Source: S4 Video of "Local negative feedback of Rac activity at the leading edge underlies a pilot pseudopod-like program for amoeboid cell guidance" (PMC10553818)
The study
The authors use light to recruit endogenous PI3K to chosen parts of the plasma membrane (opto-PI3K, 470 nm) of neutrophil-like HL-60 cells, producing PIP3 there, and test how cells choose and update their direction. Computer vision tracks each cell and repositions the light.

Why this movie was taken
To compare two layouts of two simultaneous stimulation spots, at ±90° (180° apart) or ±45° (90° apart) from the cell's initial direction of movement. Two panels, one migrating cell each; from the figure order, left is probably ±90° and right ±45°, but the frames do not label them. Cells are under agarose, imaged by TIRF. Grey signal is the Rac activity biosensor Pak-PBD-mCherry (darker appears to be more signal). The meaning of the outline colour is not stated. Initial direction is probably towards the top, as in related figures. The printed clock runs from about -62 to 306 s, about 6 s per frame; stimulation should start near 0 s. Scale bars 50 µm.

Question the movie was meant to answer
How do a cell's direction of movement and Rac signal behave over time under two simultaneous spots, and does spot placement matter?

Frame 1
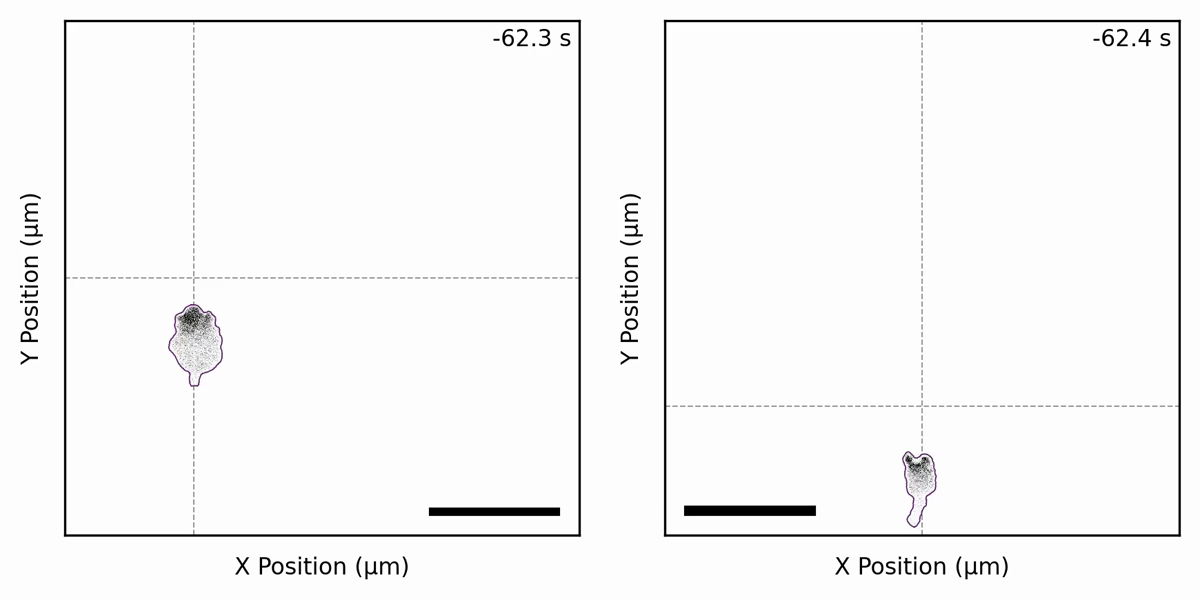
Each panel holds one neutrophil-like HL-60 cell, already polarised before any light is given. In such cells, PI3K makes PIP3 at the front membrane, and Rac there drives branched actin assembly through the WAVE complex and Arp2/3; Rac activity and actin reinforce each other, while membrane tension and rear RhoA–myosin contractility are thought to restrict other fronts, so that one usually wins. Pak-PBD binds active Rac, and TIRF reads it at the membrane against the substrate.

Both cells concentrate Pak-PBD at the end facing the top and taper at the opposite end into a pale, narrow tail, probably the uropod, so the axis fits upward migration, although one frame cannot show movement. The left cell is broad, with one dominant Rac zone at its leading margin and a weaker patch to one side. The right cell is slimmer, and its front splits into two small lobes, each with Rac signal, perhaps competing protrusions of the kind that these cells make spontaneously while exploring.

In about a minute, opto-PI3K will raise PIP3 at two sites, probably on opposite flanks in the left cell and diagonally ahead in the right. The test is whether a cell picks one site, alternates, or averages them, and whether the existing front biases that outcome.

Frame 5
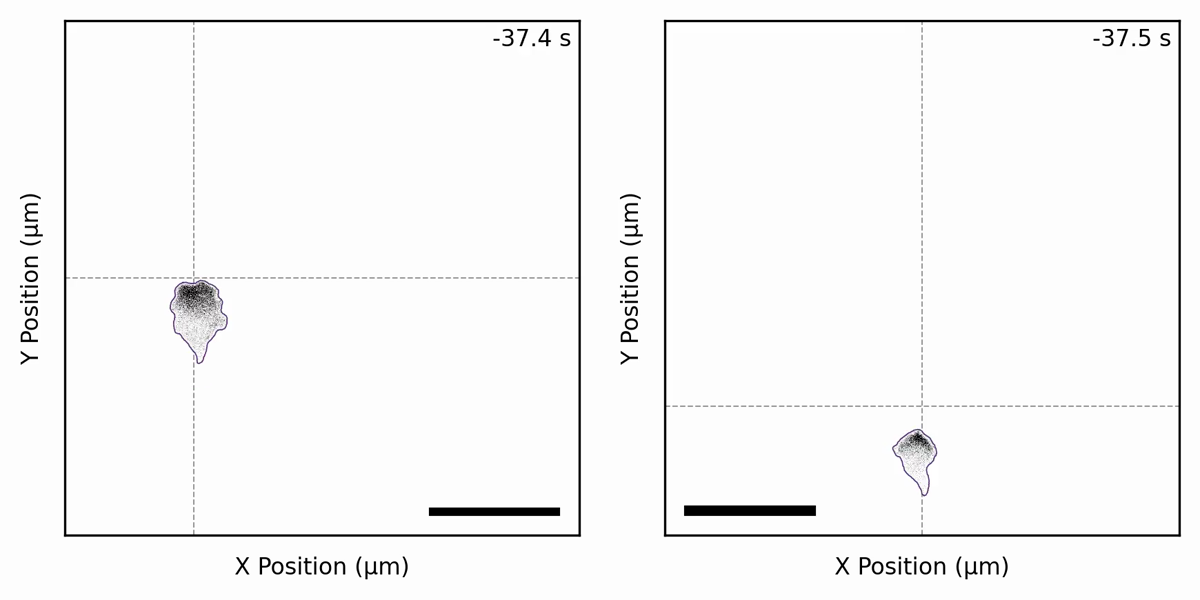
Both cells are now clearly migrating upward, which confirms the polarity inferred earlier. Front and rear advance together by about 9–12 µm in 25 s, roughly 20–30 µm/min, so protrusion at the Rac-rich front is matched by retraction at the pale tail, probably driven by myosin.

The right cell resolves its split front without any light. Its two Rac-rich lobes persist until about -50 s, then Pak-PBD gathers into one central zone behind a single peaked edge, leaving only a weakly labelled bump on one flank. The left cell briefly goes the other way: a side protrusion appears by -50 s, and Rac activity spreads toward it by -43.7 s. The signal then concentrates again at the leading edge, while the bump remains with little Rac.

This unstimulated baseline shows fronts that explore sideways yet reconsolidate within tens of seconds. Competition through membrane tension or shared limiting components could explain this, but the biosensor cannot distinguish them.

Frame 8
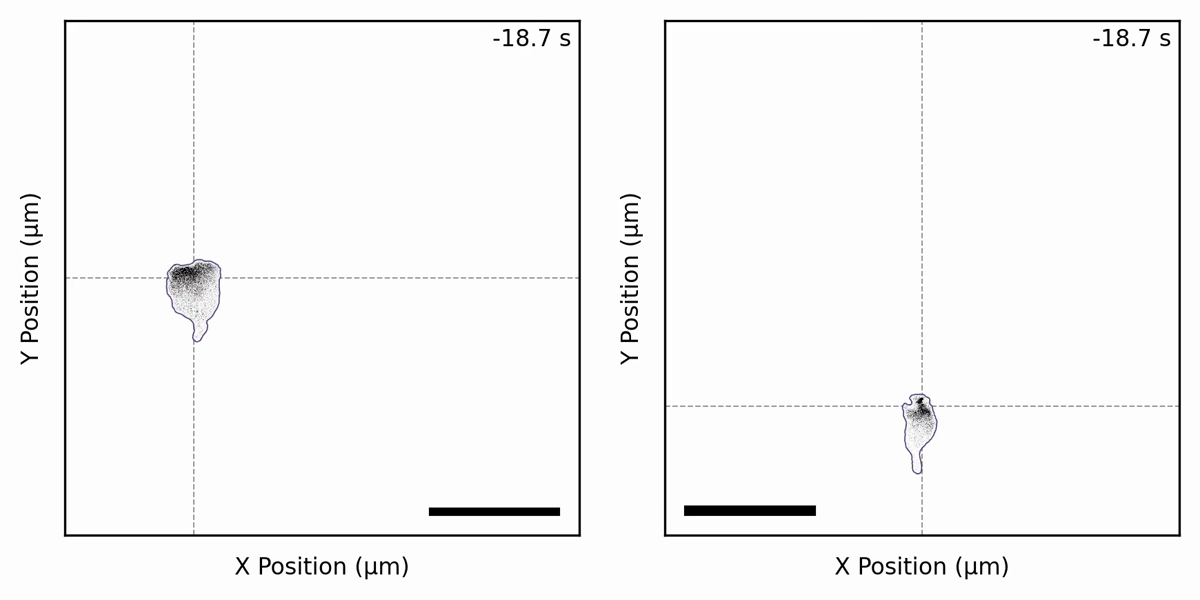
Still without stimulation, both cells keep their direction while remodelling the front. The left cell absorbs its low-Rac side bump by about -25 s, which fits a protrusion failing without Rac-driven actin assembly. Its front flattens into a broad edge with a shallow notch, and Pak-PBD spreads into a band across it, stronger on one side. Front and tail each advance about 8 µm, so protrusion and retraction stay matched.

The right cell pushes out a thin projection by -31 s, then small lobes, and loses its flank bump. Its front advances about 14 µm but its tail only about 8 µm, so the cell lengthens and narrows. Rac activity concentrates mostly behind these pale lobes, with a small spot inside. They could be pressure-driven blebs under agarose, or thin ruffles poorly attached to the substrate and so dim in TIRF.

The two cells will therefore meet the light with differently shaped fronts, a bias separate from spot placement.

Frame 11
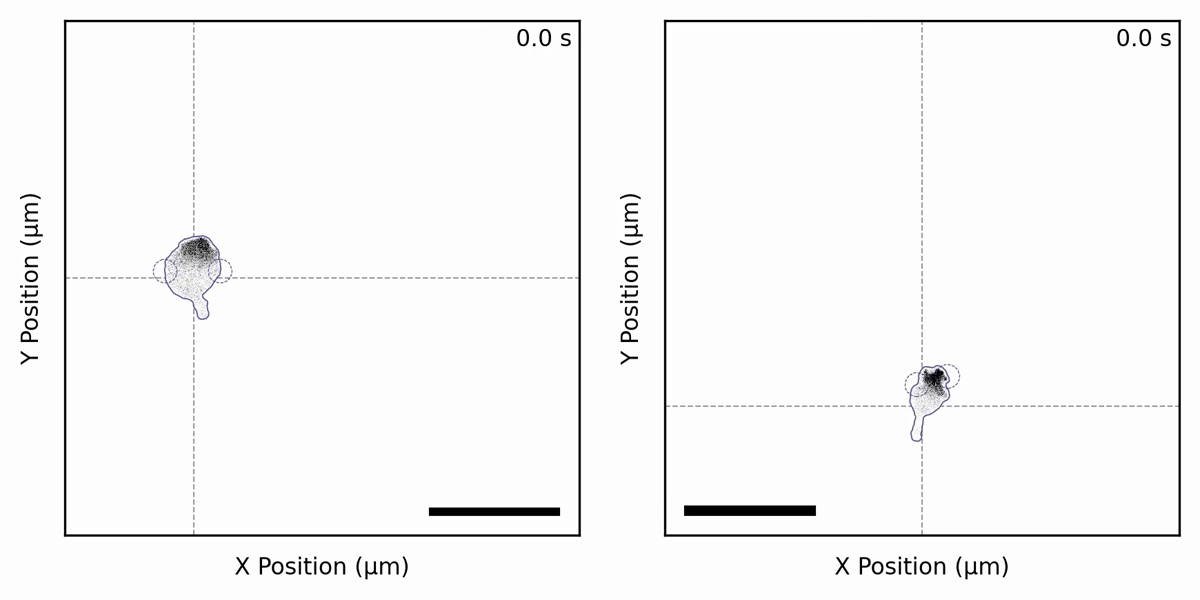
Both cells reach light onset with a single dominant front, now flanked by the dashed circles that probably mark the stimulation spots. Their placement supports the expected layouts: opposite flanks of the left cell, behind its Rac zone, and the two front shoulders of the right cell.

The left cell resolves another competition on its own. Its notch deepens by -12.5 s, with Pak-PBD in two lobes and denser in the left one (as seen facing forward). The lobes then merge, Rac becomes central by -6.2 s, and by 0 s it fills a single dome leaning slightly to the right. Front and tail each advance about 9 µm. Both spots therefore fall on membrane with little Rac activity, but the front has already begun swinging toward the right-flank spot without any light.

The right cell's Rac activity shifts toward its right shoulder, where a small projection appears by -6.2 s, and its body leans that way. Its tail advances about 12 µm, catching up after the earlier stretch. Its Rac zone lies between the spots, nearer the right one. Spontaneous exploration has thus probably given the right side a head start in both cells, and none of it can be attributed to light.

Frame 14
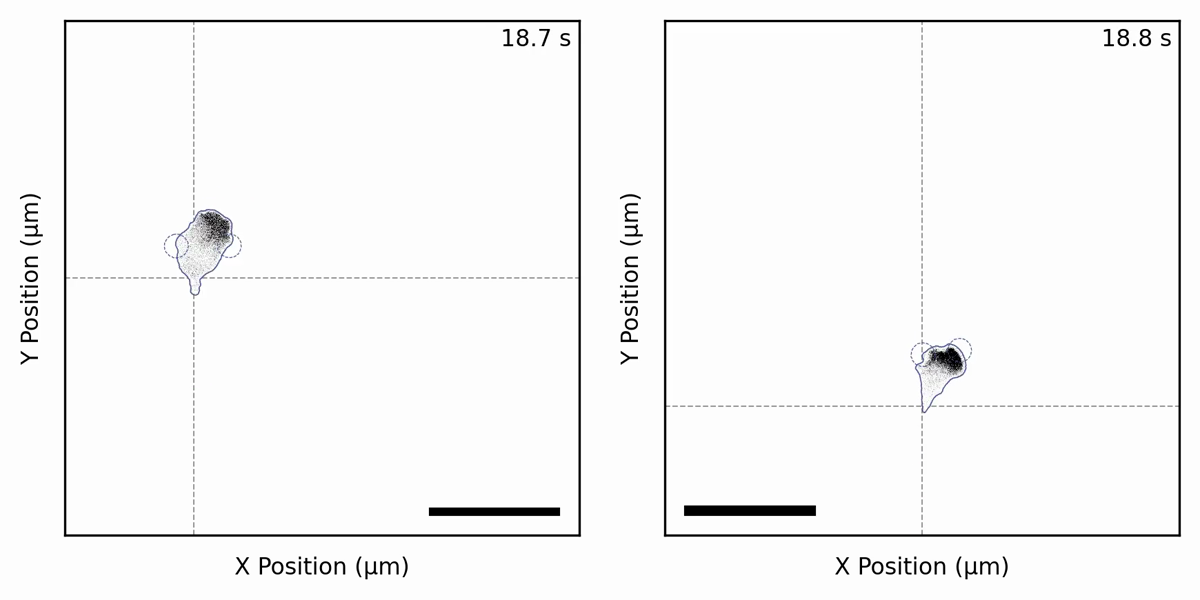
Both cells carry their existing front further toward the right-flank spot (as seen facing forward) instead of building two new ones. PIP3 made there probably feeds the nearby Rac–actin loop.

In the left cell, Pak-PBD is still spread across the front at 6.3 s, then concentrates on the right shoulder by 12.5 s and stays there. The Rac zone lies just ahead of that spot and gains little in total, so the old front seems to be sliding toward it rather than a new one igniting. The opposite flank shows no Rac rise. Front and tail still advance about 9–10 µm, so the cell veers without stalling.

In the right cell, the Rac-rich area grows by about 40% within the first 6.3 s of light, beyond its earlier range. By 18.8 s it is densest beside the right-hand spot but extends partway toward the other, where only a pale, Rac-poor corner juts out. The front widens as the tail retracts about 11 µm.

A response within 6–12 s fits signalling from PIP3 to Rac. However, both Rac zones already leaned right at light onset, so continued spontaneous drift remains possible in both cells.

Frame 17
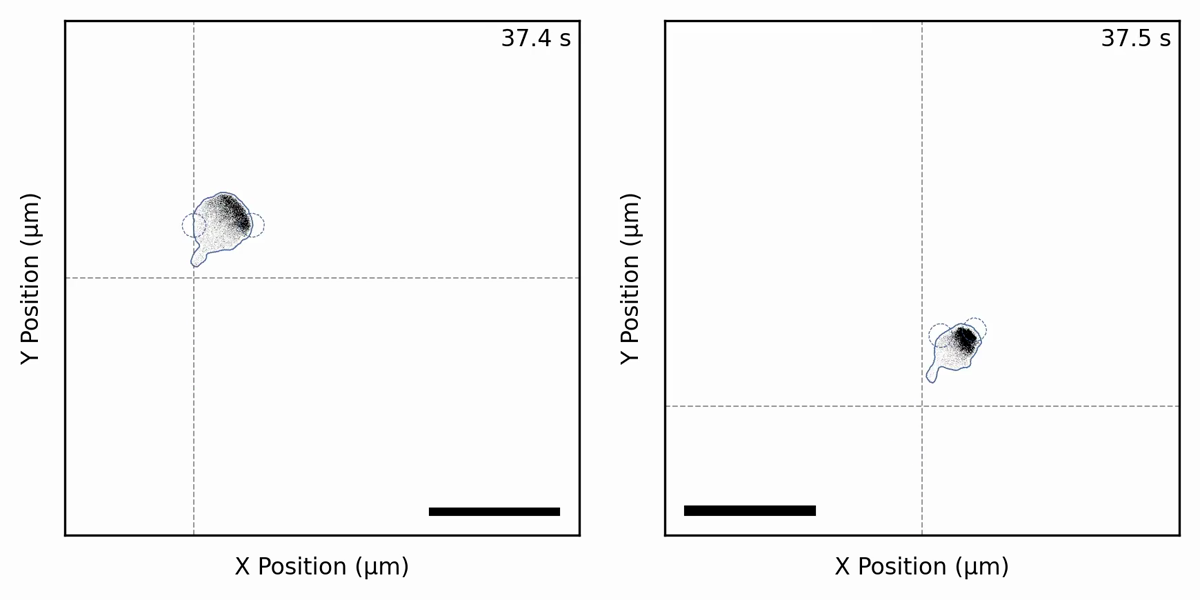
Both cells now commit to the right-flank spot by rotating one continuous front, and neither sustains a front at the other spot. PIP3 at the chosen side probably tips the Rac–actin loop already running there, while the established front restrains its rival.

In the left cell, Pak-PBD at 25 s still reaches across the top of the dome but is centred on the right shoulder, then becomes a crescent along that shoulder that ends at the spot by 37.4 s. The front moves about 7 µm sideways and 7 µm forward, so the cell has turned only partway toward a spot at 90°.

The right cell retracts its Rac-poor corner by 25 s, when Rac activity spreads across the front between the spots. Another weakly labelled peak near the losing spot at 31.3 s is gone by 37.5 s, with Rac now compact beside the winner.

Both tails, pulled in about 11 µm, now trail diagonally, so the rear realigns behind the front. Sustained, directed turning makes spontaneous drift less likely, though initial bias may still have picked the side.

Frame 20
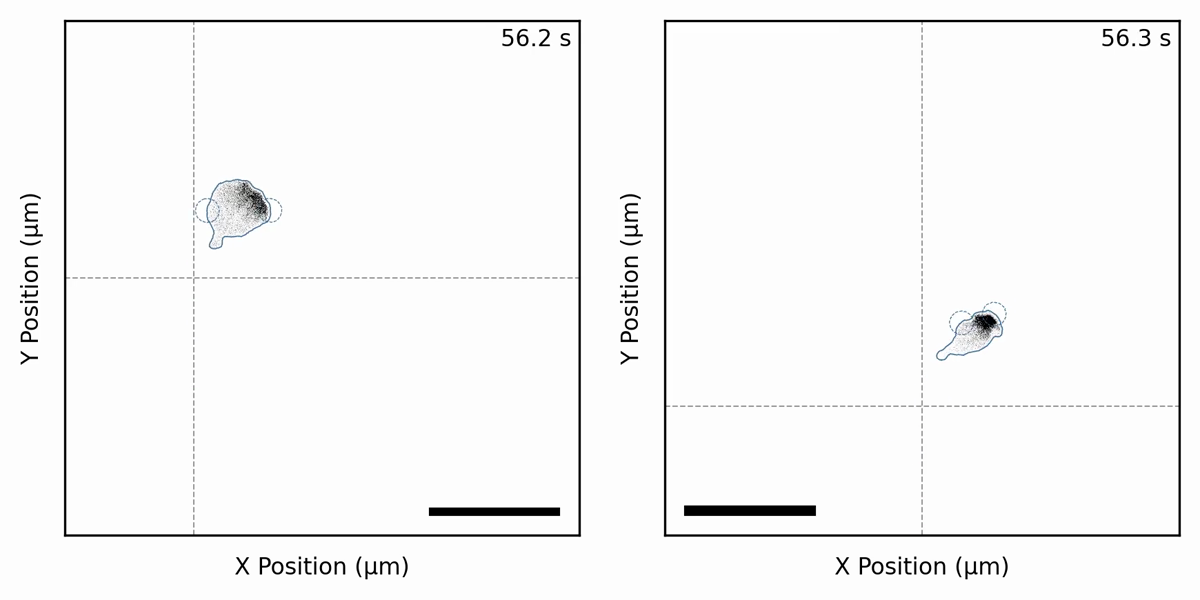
Both cells hold their choice of the right-flank spot and consolidate it, while the losing flank shows no Rac activity strong enough to compete despite a light spot that keeps following it. Light alone, and presumably the PIP3 it makes, is not sufficient to build a front there, probably because the established front restrains a second one.

The left cell's Pak-PBD becomes weaker and more diffuse at 43.7 s, then gathers on the shoulder beside the spot by 50 s. The cell moves about 7 µm sideways and 5 µm forward, so it still cuts diagonally between its old heading and a spot at 90°. Its losing flank is drawn in by about 6 µm.

The right cell seems to overshoot and correct: Rac spreads along the outer flank beyond the spot by 43.8 s, separates into stronger and weaker patches by 50 s, then compacts beside the spot, leaving a Rac-poor corner outside. Persistent local PIP3 may keep pulling Rac back, although spontaneous front splitting could look similar. The body narrows and its tail swings round, aligning the whole axis roughly with the 45° target.

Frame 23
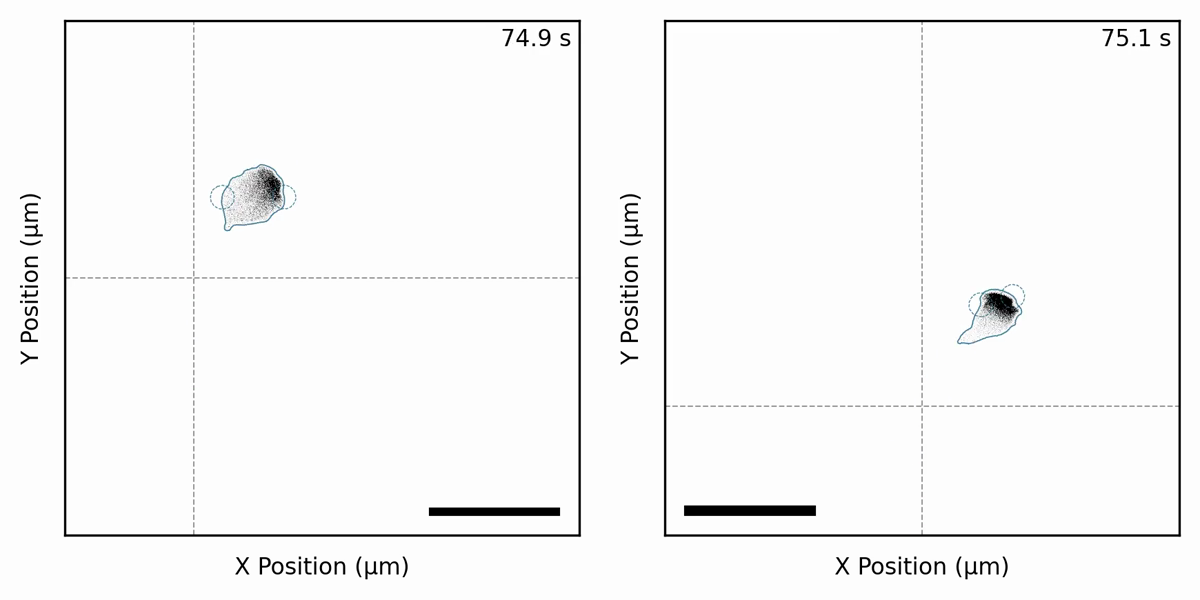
Both cells keep moving diagonally, but the Rac front within each is still being redistributed, so the choice of side looks stable while front shape does not.

The left cell spreads Pak-PBD over its front at 62.4 s, then draws it back to the right shoulder, just ahead of that spot, by 74.9 s. It moves about 5–6 µm sideways and 5 µm forward, still well short of a 90° turn. This may be a compromise between the old front's persistence and lateral PIP3. Its narrow tail is largely pulled in, and the opposite flank remains Rac-poor.

The right cell briefly notches its front into two Rac lobes at 62.6 s, then merges them into a larger zone. Rac extends along the outer flank by 68.8 s, then swings back across the front, reaching the edge of the other spot by 75.1 s. With closely placed spots, that PIP3 may be feeding the same front, although spontaneous exploration could do this too. The cell still travels about 10 µm at roughly 45°, tail following.

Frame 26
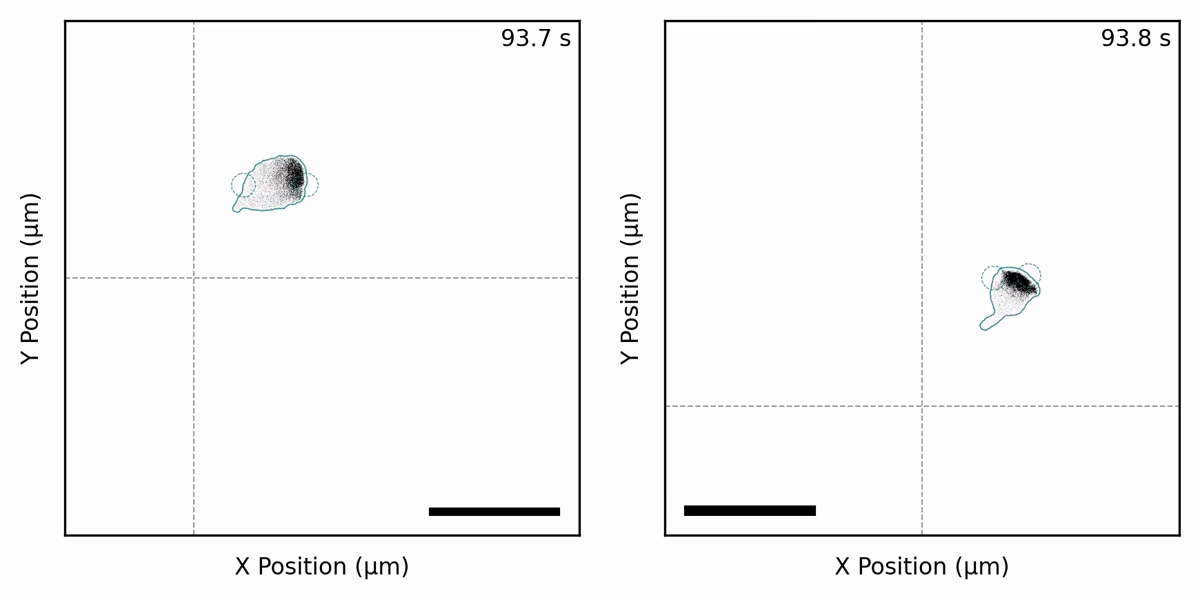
The left cell is now turning its whole polarity axis toward the lateral spot, no longer just veering. Pak-PBD moves from the right shoulder down onto the flank by 81.2 s and stays compact beside the spot. The leading side advances about 8 µm sideways while the old front gains only about 4 µm, and the body lengthens sideways. The tail shifts toward the opposite flank, so the losing spot now lights membrane near the new rear. There, contractility and distance from the Rac–actin loop probably make PIP3 even less effective, which would reinforce the choice.

The right cell keeps travelling about 10 µm at roughly 45°. Its Rac zone spans the gap between the spots at 81.3 s, leans right by 87.6 s, then becomes a band reaching an outer tip beyond the right spot by 93.8 s. The corner at the other spot is Rac-poor, so the earlier swing toward it did not become a switch. The trailing body draws in, leaving a thin tail.

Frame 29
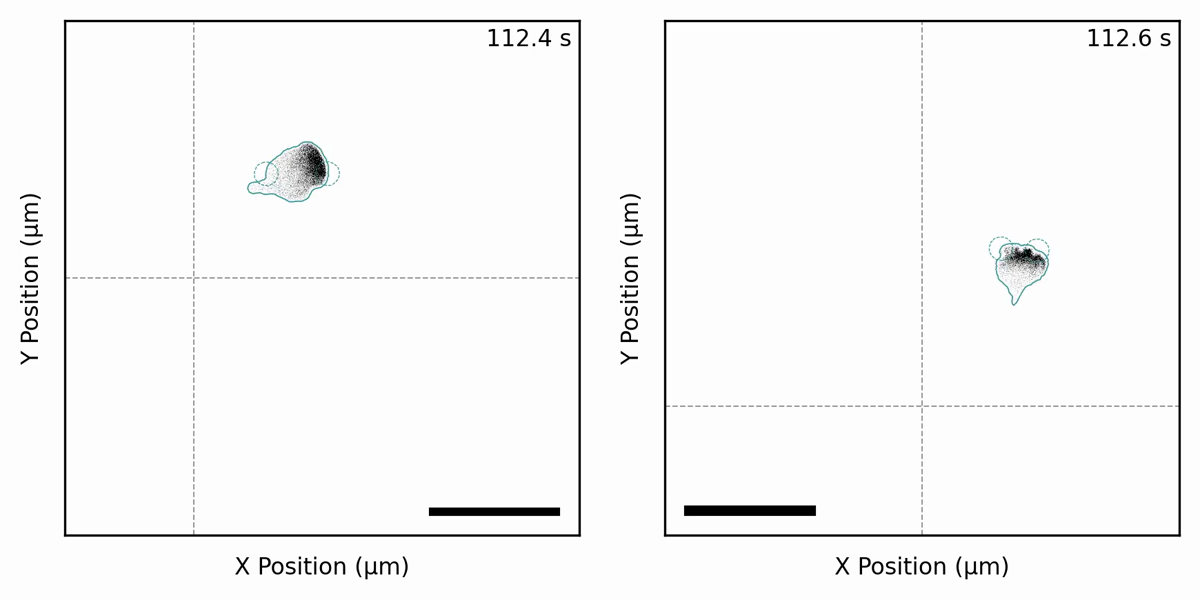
The two cells now diverge: the left cell swings its rear into line behind its chosen front, while the right cell steers back between its two spots.

In the left cell, Pak-PBD stays on the leading side beside the right-hand spot, and that side advances about 8 µm sideways while the cell gains about 4–5 µm along its original heading, so its path is still about 30° short of the spot. The tail swings round until it trails almost opposite the Rac zone, next to the losing spot, which still evokes no Rac rise. Rear contractility there probably helps to hold the choice; in other experiments with HL-60 cells, a retracting edge resisted receptor input, partly through ROCK (PMC10150694).

The right cell's Rac zone withdraws from the outer tip by 100.1 s, spans the gap between spots by 106.3 s, and breaks into patches behind a lobed edge by 112.6 s. Its heading bends to roughly 20° from the original direction, and the tail follows by swinging about 11 µm sideways. Its earlier "commitment" therefore looks provisional. Two nearby PIP3 sources may feed one shared front, giving an averaged direction, although this could be the start of a switch or spontaneous wandering.

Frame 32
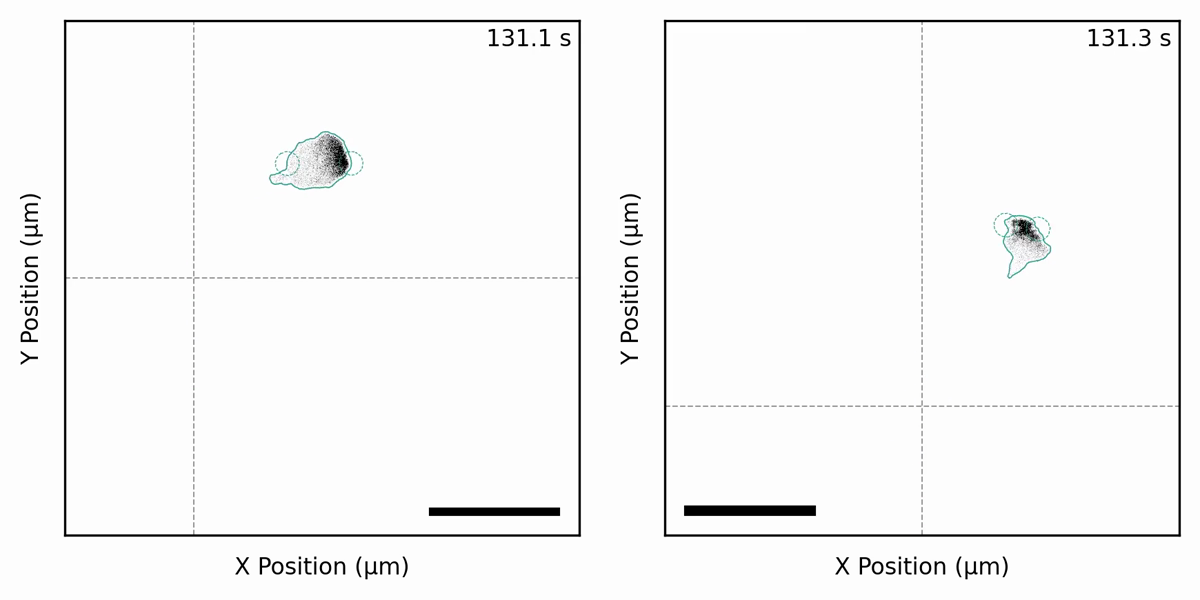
The left cell keeps rotating slowly onto its chosen axis, while the right cell goes on steering between its two nearby spots.

In the left cell, Pak-PBD narrows from the shoulder above the right-hand spot into a band along the leading edge next to it. Front and tail each advance about 8 µm sideways and 3–4 µm along the original heading, so rear retraction now works in the new direction, although the path is still about 25° short of the spot. The losing spot, over the trailing body, still evokes no Rac rise.

The right cell moves about 9 µm almost along its original heading. Its patchy Rac band lies between the spots at 118.8 s, then slants along the right shoulder and briefly loses about a third of its area by 125.1 s, as a Rac-poor corner juts toward the left spot. By 131.3 s Rac has compacted into a narrow lobe midway between the spots, leaving a Rac-poor outer corner behind. The front has not switched to the other spot, which favours one front fed from both sides, although lingering persistence or spontaneous wandering could also keep it central.

